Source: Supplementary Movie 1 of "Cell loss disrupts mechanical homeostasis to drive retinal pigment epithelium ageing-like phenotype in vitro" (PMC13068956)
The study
The authors use a non-dividing monolayer of human retinal pigment epithelium cells derived from induced pluripotent stem cells (iRPE), grown on soft (4 kPa) laminin-coated polyacrylamide hydrogels. They set out to lower cell density on demand and study how the epithelium's structure, mechanics and function respond.

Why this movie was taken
It is part of setting up the model. On culture day 10 the cells were transduced with an AAV carrying FKBP-caspase 8, a fusion protein designed to start apoptosis when the drug AP20187 dimerises it. On day 15 the drug (100 nM) was added for 24 h. Red is mApple, marking cells that express the construct; white is SiR-Actin, a live actin dye. Single panel, live time-lapse. The printed clock runs from 0.00 to 14.85 h over 46 frames, about 20 min apart; whether 0.00 h is the moment of drug addition is not stated. Scale bar 100 µm.

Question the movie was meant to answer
What happens to the cells and the monolayer during AP20187 treatment, where, and how widely?

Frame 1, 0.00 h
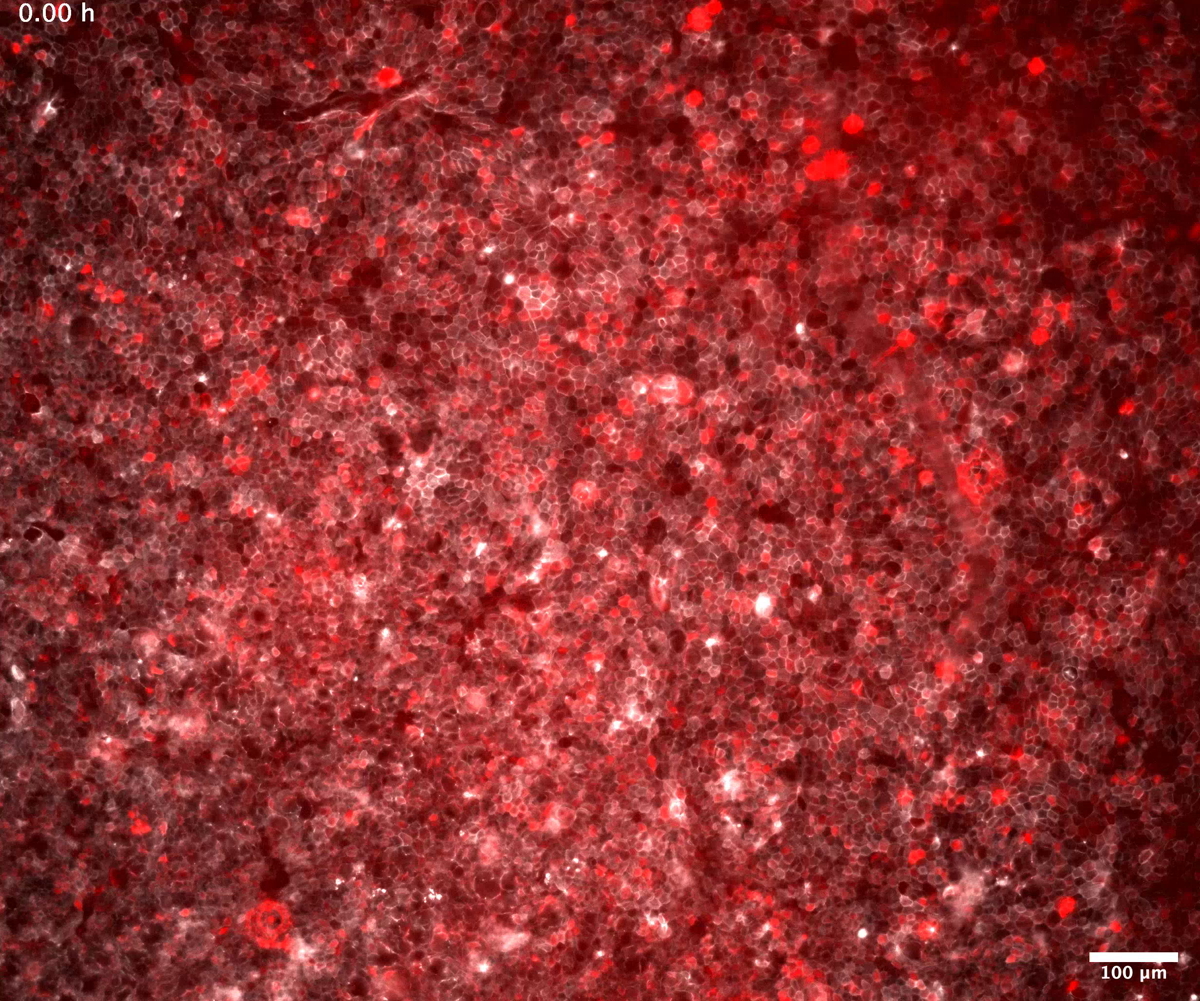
Retinal pigment epithelium is a single sheet of polygonal cells, each held to its neighbours by tight and adherens junctions backed by a contractile actomyosin belt. In the eye, this sheet seals the outer blood-retinal barrier and supports photoreceptors. Mature RPE hardly divides, so it is known to close gaps left by lost cells mainly by spreading and rearranging the survivors. The experiment exploits this: AP20187 pulls FKBP-caspase 8 molecules together, and the dimerised initiator caspase should activate executioner caspases only in cells carrying the construct.

At 0.00 h the monolayer is densely packed and essentially continuous, with SiR-Actin outlining small cells, roughly 15 µm across, joined along nearly unbroken borders. Expression is mosaic: a scattered minority of cells are very bright for mApple, many are dimmer, and some are dark, so caspase dose probably differs between neighbours, although out-of-focus haze makes the dim cells hard to score. The sheet is not perfectly uniform: a patch of elongated, fibre-rich cells, a few dark spots and some compact actin-bright bodies are already present, perhaps earlier cell loss or debris. No widespread death is evident, so this serves as the baseline, though drug may already be present.

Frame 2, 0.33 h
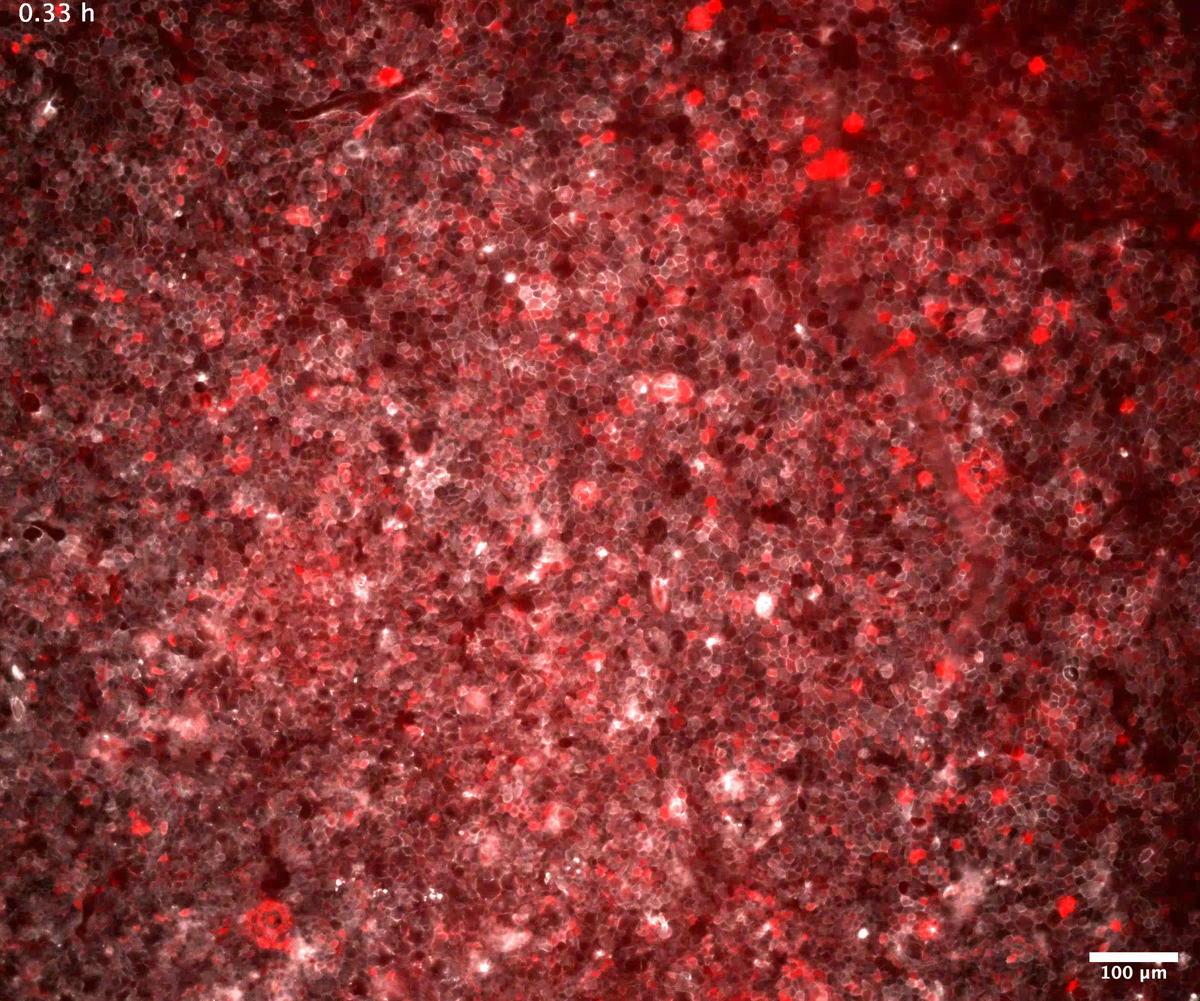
The monolayer has not visibly responded in these first 20 minutes. The same brightly mApple-positive cells sit beside the same neighbours, their SiR-Actin borders remain joined, and no new gap, rosette of converging cells or wave of rounding or blebbing appears. The elongated, fibre-rich patch and the dark spots also persist, so they look like standing features of this culture rather than fresh injury.

If the drug is already present, this quiet is not evidence that caspase 8 is inactive. In other cells, dimerisation itself is quick, but executioner caspases must then build up past inhibitors such as XIAP before they cut the cytoskeletal targets that make dying cells contract, and that lag varies from cell to cell. The mApple signal is slightly weaker across the whole field, including in cells whose shape is unchanged; this is more likely bleaching or a focus shift than loss of expressing cells.

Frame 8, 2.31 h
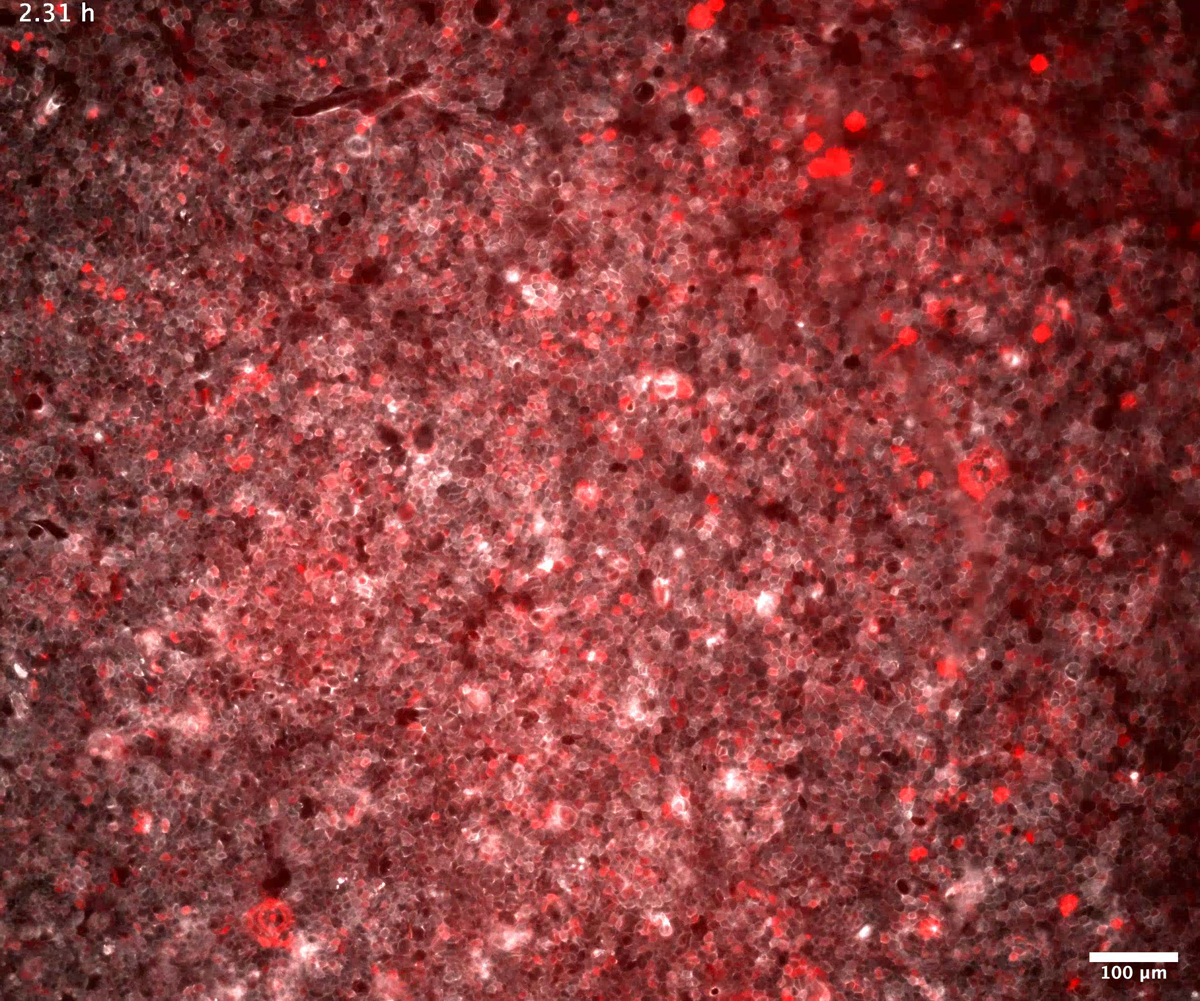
The first cell losses now break the early quiet, while the sheet as a whole stays joined. The brightly mApple-positive cell beside the fibre-rich patch rounds up and shrinks over the first hour, brightens for SiR-Actin at 1.3 h, and has left its place by 1.65 h. Its neighbours' actin then converges on that point as a small star, so the site closes within about 20 minutes, and a round mApple-positive body lies nearby in the same frame, probably the shed cell. This sequence of contraction, expulsion and neighbour convergence is what apoptotic extrusion should look like, although nothing here reports caspase activity.

Dark spots one to two cells wide also appear from about 1.3 h at separate places. One, already a dark cell at the start, widens from about 14 to 20 µm by 2.31 h, and a strand briefly crosses it; it may be an opening in the sheet or a swelling cell. The scatter fits independent thresholds and argues against a spreading wave.

Most other bright cells, including the large clusters, remain. SiR-Actin still outlines small, packed survivors, with no obvious spreading.

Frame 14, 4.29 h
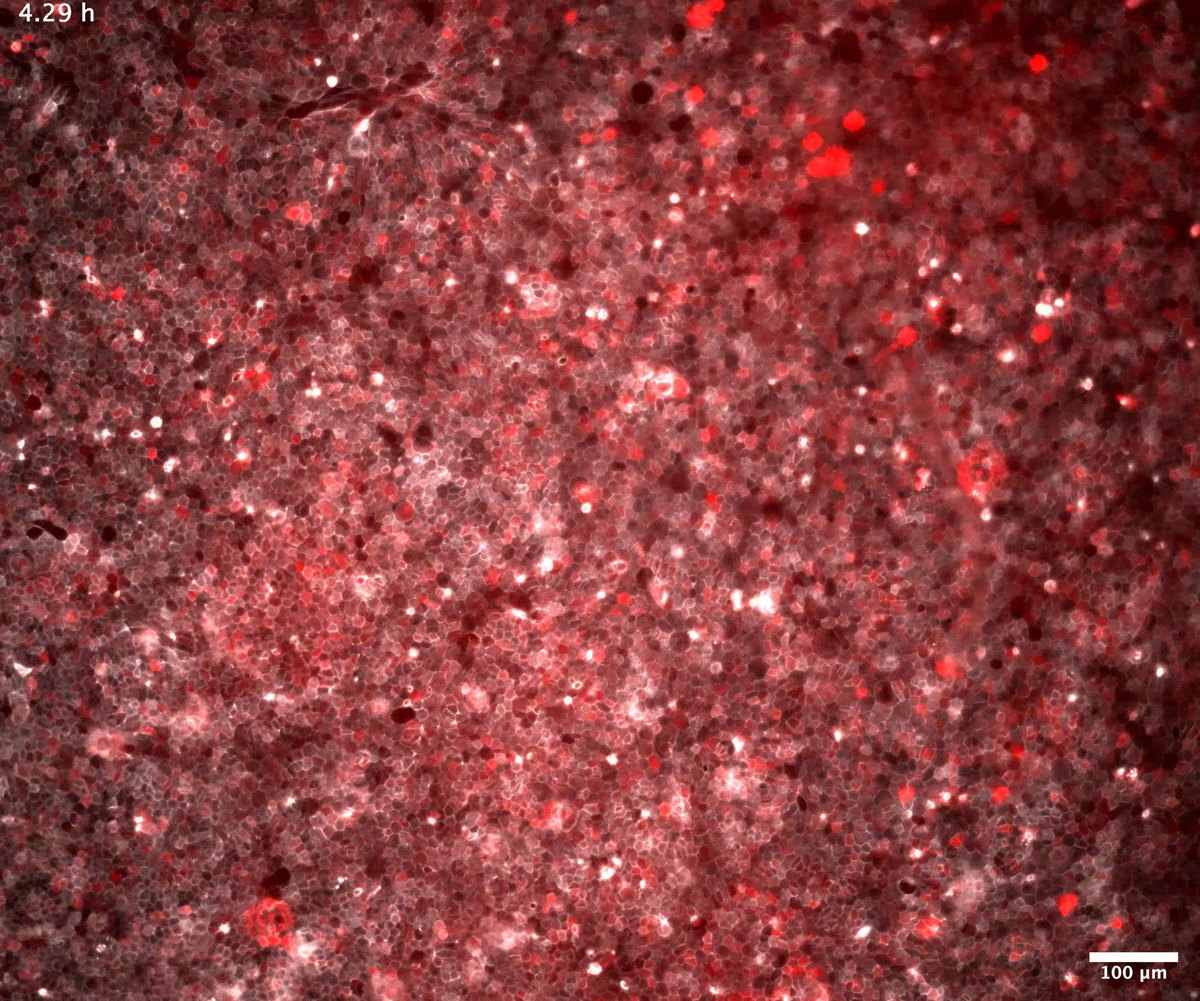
Widespread but cell-by-cell death is now probably under way, and its clearest sign is actin condensation. A few cells contract into compact SiR-Actin-bright bodies by about 3 h, and by 4.29 h some sixty new ones are scattered across the sheet, with the rate rising after 3.6 h. They are spread evenly, with no advancing front, as expected if each cell crosses its own caspase threshold.

The early losses favour strong expressers: about two thirds of these bodies arise where mApple was within the brightest tenth of the field, against one in ten expected by chance. This fits a dose effect, with more FKBP-caspase 8 reaching threshold sooner, although the largest bright cluster persists.

Caspase cleavage of ROCK1 is known to drive contraction of dying cells (PMC11139034), and extrusion rings can form in the dying cell or its neighbours (PMC7810754). Some bodies here begin as a tiny actin ring that becomes a compact body within about 20 minutes, so the ring encloses a contracting cell, not a hole; its owner is unresolved. Borders around the bodies stay joined. One dark spot widens to almost 30 µm by 3.6 h and then begins to shrink, so local openings, if that is what it is, are being closed.

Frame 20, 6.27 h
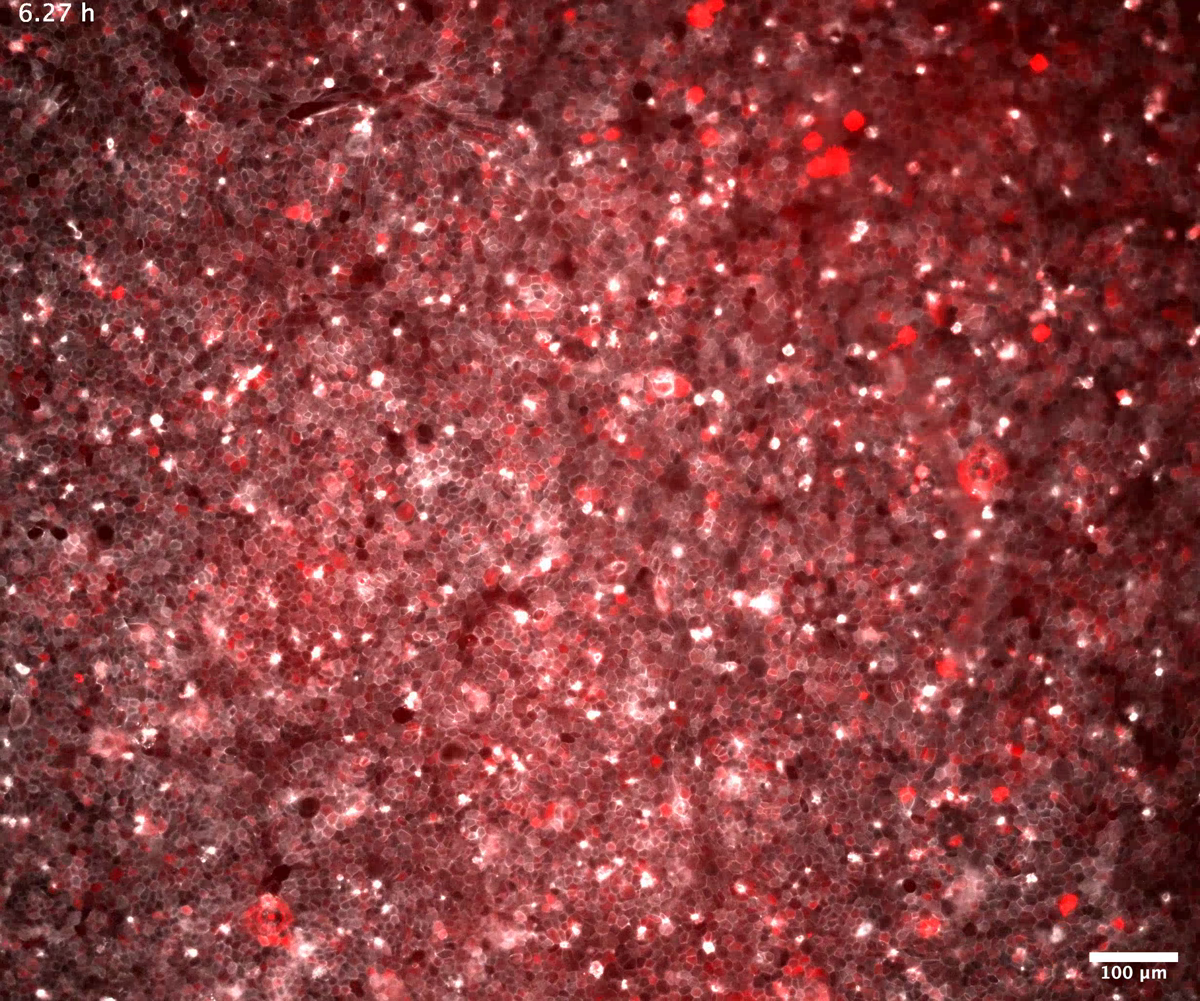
Death has become widespread while staying cell by cell: new SiR-Actin-bright bodies number about two hundred by 6.27 h, increasing steadily at roughly 100 per hour across the whole field. They arise between intact neighbours, evenly spaced, with no front advancing from earlier sites. The bias toward strong mApple expressers is weaker than before, about one third of the new bodies instead of two thirds. This fits many independent caspase 8 activations in which high expressers go first and weaker ones follow, though haze and uneven illumination limit scoring of mApple.

Many bodies persist for an hour or more, so their growing number reflects accumulation as well as new deaths. A few are lobed or beaded, consistent with caspase-driven contraction and fragmentation. The brightest mApple-positive clusters still do not change. Those in the upper field show no SiR-Actin outlines of cells within them, so they are perhaps rounded or dead material on the sheet and not resistant epithelium.

Borders around most bodies remain joined. Survivors are therefore probably drawing into each vacated space as the dying cell shrinks, although a dark spot that appears by about 5 h and persists may be a local gap. Broad enlargement of survivors is not yet evident.

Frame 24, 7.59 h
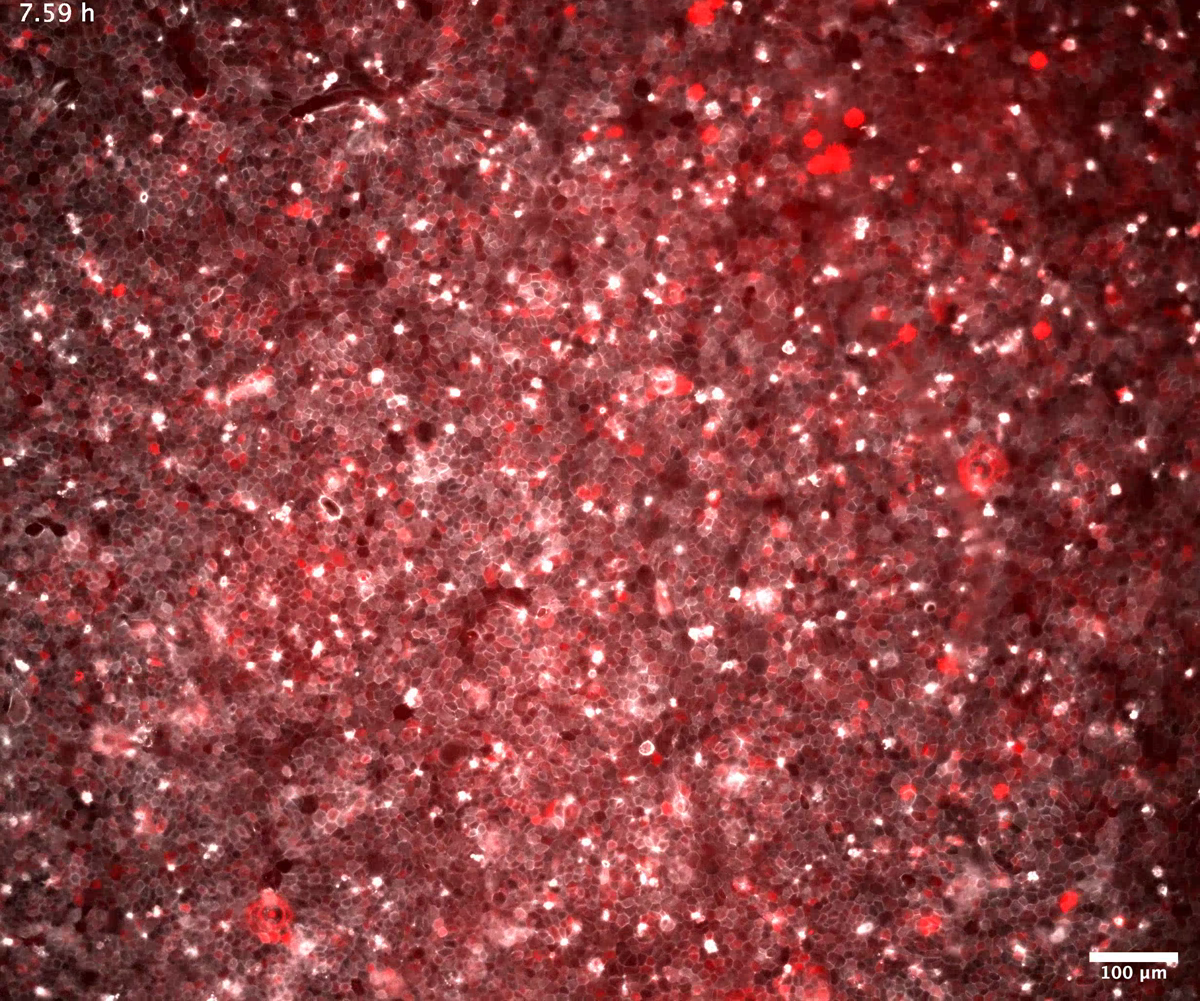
Cell-by-cell death continues and the sheet keeps closing behind it, at a steady pace of roughly 100 new bodies per hour, not accelerating. Most SiR-Actin-bright bodies present at 6.27 h are still in place at 7.59 h, with new ones added singly between intact neighbours. Much of what is visible is therefore accumulated remains, either still lodged in the sheet or sitting on it.

Actin rings now come in two kinds. Small ones, about a cell wide, still contain a cell. The conspicuous one, new by 7.59 h, surrounds a dark, elongated space about 22 by 13 µm. A large mApple-positive cell occupied that place until 6.93 h, an actin arc formed along its edge at 7.26 h, and then its contents were gone with no compact body left inside. That ring therefore probably belongs to the neighbours, assembled around an emptied site, although a single focal plane cannot prove it.

Several dark spots at 6.27 h have shrunk or gone, which favours local closure over lasting holes, although a focus change could hide some. The brightest mApple-positive clusters persist. Survivors' borders stay joined; some cells are large, but I cannot see a general increase in cell area.

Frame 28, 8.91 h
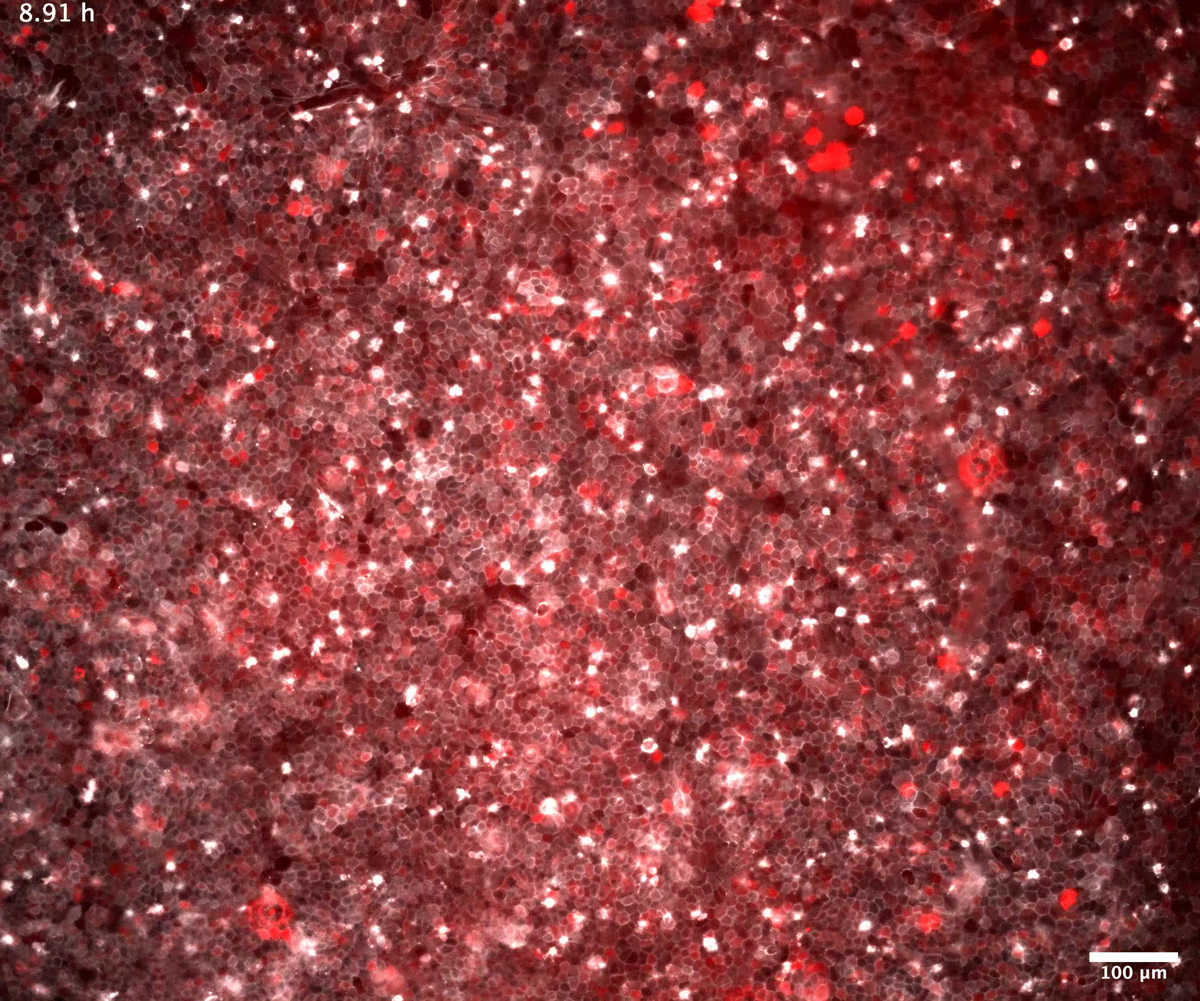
The surviving RPE cells are closing the spaces left behind, and one actin ring shows how. The conspicuous ring, open at 7.59 h across roughly two cells, narrows to a slit by about 8.25 h and is nearly shut by 8.91 h, with neighbours drawn up along a bright SiR-Actin seam. Because the cell that filled it had already gone, this favours a purse string in the neighbours. In other epithelia, neighbours also crawl in beneath by basal lamellipodia (PMC7810754); such protrusions are not visible here.

A smaller ring nearby behaves differently: after holding its shape for over an hour it fills in and becomes a compact actin-bright body that grows brighter by 8.91 h. It therefore marks a cell contracting to die, not a hole being sealed, and similar small rings should not all be counted as wound closure.

Elsewhere, death continues singly but more slowly, roughly 70 new bodies per hour, now matched by others that dim or disappear, so the total has reached a plateau. A round dark spot persists without closing, perhaps a lasting gap or a dark cell. The brightest mApple-positive clusters remain, and survivors have not clearly enlarged across the sheet.

